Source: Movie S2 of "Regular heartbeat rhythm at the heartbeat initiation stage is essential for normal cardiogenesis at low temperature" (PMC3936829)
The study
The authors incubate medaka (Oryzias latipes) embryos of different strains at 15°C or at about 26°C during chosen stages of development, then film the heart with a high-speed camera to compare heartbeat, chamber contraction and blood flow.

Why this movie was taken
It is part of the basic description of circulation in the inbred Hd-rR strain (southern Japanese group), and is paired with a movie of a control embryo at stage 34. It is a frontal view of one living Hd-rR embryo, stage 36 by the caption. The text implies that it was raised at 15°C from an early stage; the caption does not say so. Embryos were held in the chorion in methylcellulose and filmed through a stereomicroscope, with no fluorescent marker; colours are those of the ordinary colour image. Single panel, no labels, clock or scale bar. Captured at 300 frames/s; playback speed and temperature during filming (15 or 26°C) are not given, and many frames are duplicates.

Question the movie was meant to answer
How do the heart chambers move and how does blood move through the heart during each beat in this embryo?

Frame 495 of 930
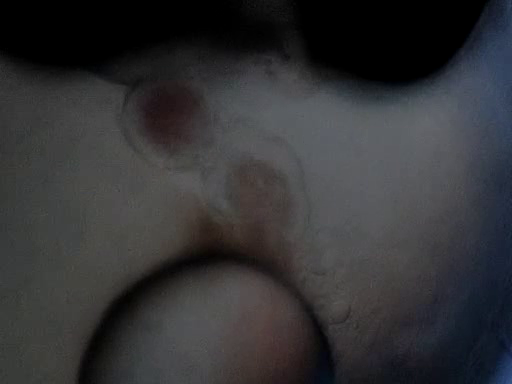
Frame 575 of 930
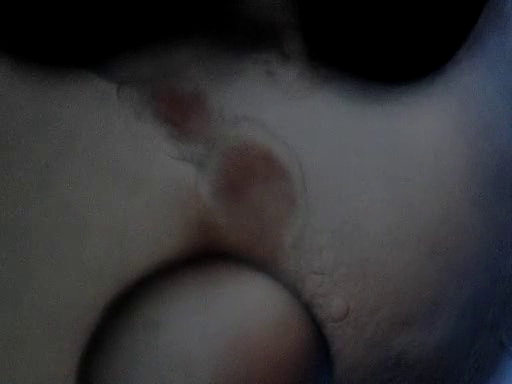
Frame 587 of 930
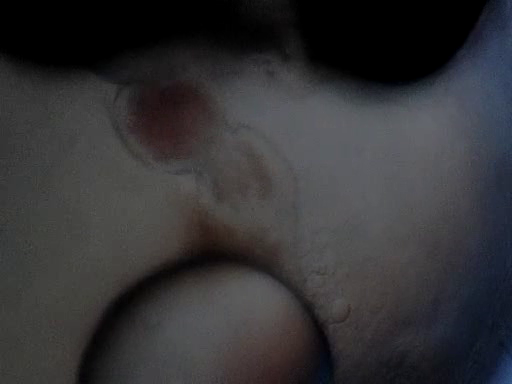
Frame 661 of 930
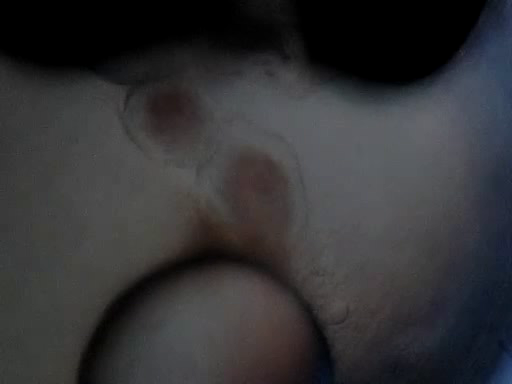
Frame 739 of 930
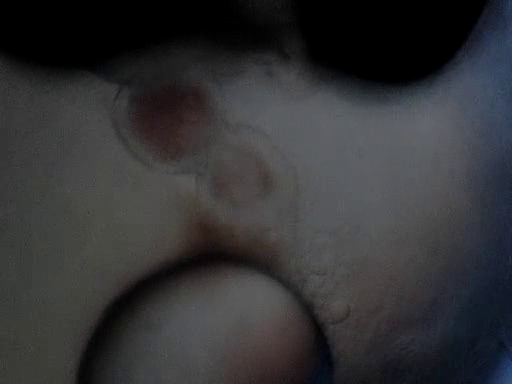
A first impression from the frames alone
A cell-free notch appears in the full ventricle after the atrium has emptied and closes when contraction starts. Seen: the notch recurs in every cycle at the same phase (frames 1, 160, 319, 451, 610, 769, 902-929). It follows the last visible red-cell delivery and is gone once the pool rounds up (186, 343, 495, 637). In frames 131-133 and 285-292 the canal side of the pool is first diffusely paler or mottled, and only later has a sharp-edged notch. Inference: the gradual paling slightly favours late entry of cell-poor plasma, so that the atrium would deliver cells first and plasma last. The sharp edge at 160 and 610, and a folded dark contour at the inner curvature beside the canal, fit cushion tissue bulging inward as the canal closes. If it is tissue, its disappearance in early systole would mean that canal tissue is pushed back toward the atrium under pressure. Either answer bears on how a heart with immature or no valve leaflets seals its canal.

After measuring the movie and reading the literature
Blood-free dent marks the closing heart canal
In all seven beats filmed in one fish embryo, a pocket without red blood cells forms at the entrance of the ventricle as filling ends and fades early in contraction, and a fainter version appears at the same point of the beat in the one control heart.

What fills the notch could not be tested: that needs an endocardial label, a plasma dye or a second view. The one available test, outer-wall movement, came out partly against the reading I lean to.

The notch itself is real. As the ventricle of this medaka embryo finishes filling, its red blood becomes kidney-shaped, with a dent facing the atrioventricular canal. It was there in 7 of 7 beats, with 5-11% of the haemoglobin signal of its flanks. The concavity reaches 423-538 px at offsets 26-30 and falls to 55-143 px at 58-62, six beats each. If one file frame is 1/300 s, the rate is 118 beats/min, near the paper's 117.5 at 26°C, and the notch lasts about 0.1 s (inference).

Two details change the first reader's account. In 5 of 6 beats the dent starts while a little red is still in the canal. It also survives into early contraction, when the ventricular wall is already moving inward.

The one control embryo shows a shallower dent at the same phase in 5 of 5 beats measured. It is therefore not evidence of the cold-induced defect; two embryos support no wider claim.

Tissue or plasma? In 5 of 6 beats the dent deepens after the canal has cleared, and in 6 of 6 the atrial wall is by then moving outward. This favours canal wall or cushion tissue closing into the mouth. But in the same 6 of 6 beats the ventricle still enlarges by 0.9-4.0 px, as late plasma would require, and before that the atrium continues to shrink after most red has left. I put tissue at 45%, plasma at 40% and projection at 13%.

The fading is mixed: weak red enters while the lower lobe shrinks away. The atrial wall moves out 6.9-9.9 px in 6 of 6 beats as the dent closes. That could be plasma reflux or tissue displacement, but the control atrium also widens without red, so it is not specific. Neither "tissue pushed back" nor "plasma pushed back" is shown. Red cells were not seen crossing backwards, although forward passage is detected at the same place in 6 of 6 beats. With one projection this does not contradict the caption's regurgitation.

Fig. 2B already shows the notch without comment, and the paper names cushions as the valve. Late-diastolic backflow in medaka and cushion occlusion are known. What remains is a modest bright-field timing sign at the canal, of unknown composition.

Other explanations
1. Late cell-poor plasma, about 40%. For: the atrial NE wall keeps moving in after most red has gone (55.0 -> 48.7 px, offsets 8-16); the ventricle enlarges as the notch forms and deepens (6 of 6 beats); while the notch shrinks (offsets 34-38 to 50-54), the atrial NE wall moves out 6.9-9.9 px in 6 of 6 beats, with averaged atrial red near zero. Against: the atrium is re-expanding during the deepening, 6 of 6; the control atrium also widens without red (one wall probe 44.5 -> 54.0 px, offsets 18-42, index 0.002-0.008; the other probe lost the wall after offset 30), so widening is not specific; canal motion or clear jelly could move the wall.
2. Projection of two red lobes, about 13%. For: one view; lobe retreat contributes to the fading. Against: index at the notch falls 0.077 -> 0.012 (offsets 8-28) while the lower lobe rises 0.059 -> 0.247; a related notch is seen in a second embryo at another camera orientation, though that is not a second view of the same heart.
3. Compression, drift or display, under 2%: phase-locked in 7 of 7 beats and in a second movie.

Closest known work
Nearest: PMC11346936 (opened, passages), medaka micro-PIV. Same: valveless narrow canal, with ventricle-to-atrium flow late in ventricular diastole at 8 and 13 dpf. Differs: no cell-free notch in the passages read.
PMC6463132 (opened, passages): review; cushions as filler tissue occluding the canal when muscle contracts.
PMC8794269 (opened, passages): labelled zebrafish valve, open in atrial contraction and closed in atrial filling.
PMC4894956 (opened, passages): endocardial cells in canal jelly of beating zebrafish hearts.
PMC3790852 (opened, passages): bright-field zebrafish; closing of the ventricular-bulbar valve separates red cells into two groups, a similar sign at another valve.
Left as new: only the phase-resolved description of a red-cell-free notch at the atrioventricular mouth in two medaka embryos. Its composition is not established.

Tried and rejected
Outer-wall growth test: run per beat; ventricle enlarges slightly in 6 of 6, which goes against pure tissue movement but does not prove inflow. Edge sharpness: mixed. Notch brightness: not diagnostic. Notch as a mark of regurgitation: dropped, because it is in the control. Atrial widening as evidence of plasma reflux: not specific, because it is in the control. Red-cell reflux: no red bridge across the canal; in the band on the ventricular side the index stays at or below 0.006 from offset 70 to 106. Red does approach the canal from the atrial side late (0.019-0.066 at offsets 82-106), read as the full atrium. One projection cannot exclude overlap or a faint reflux.

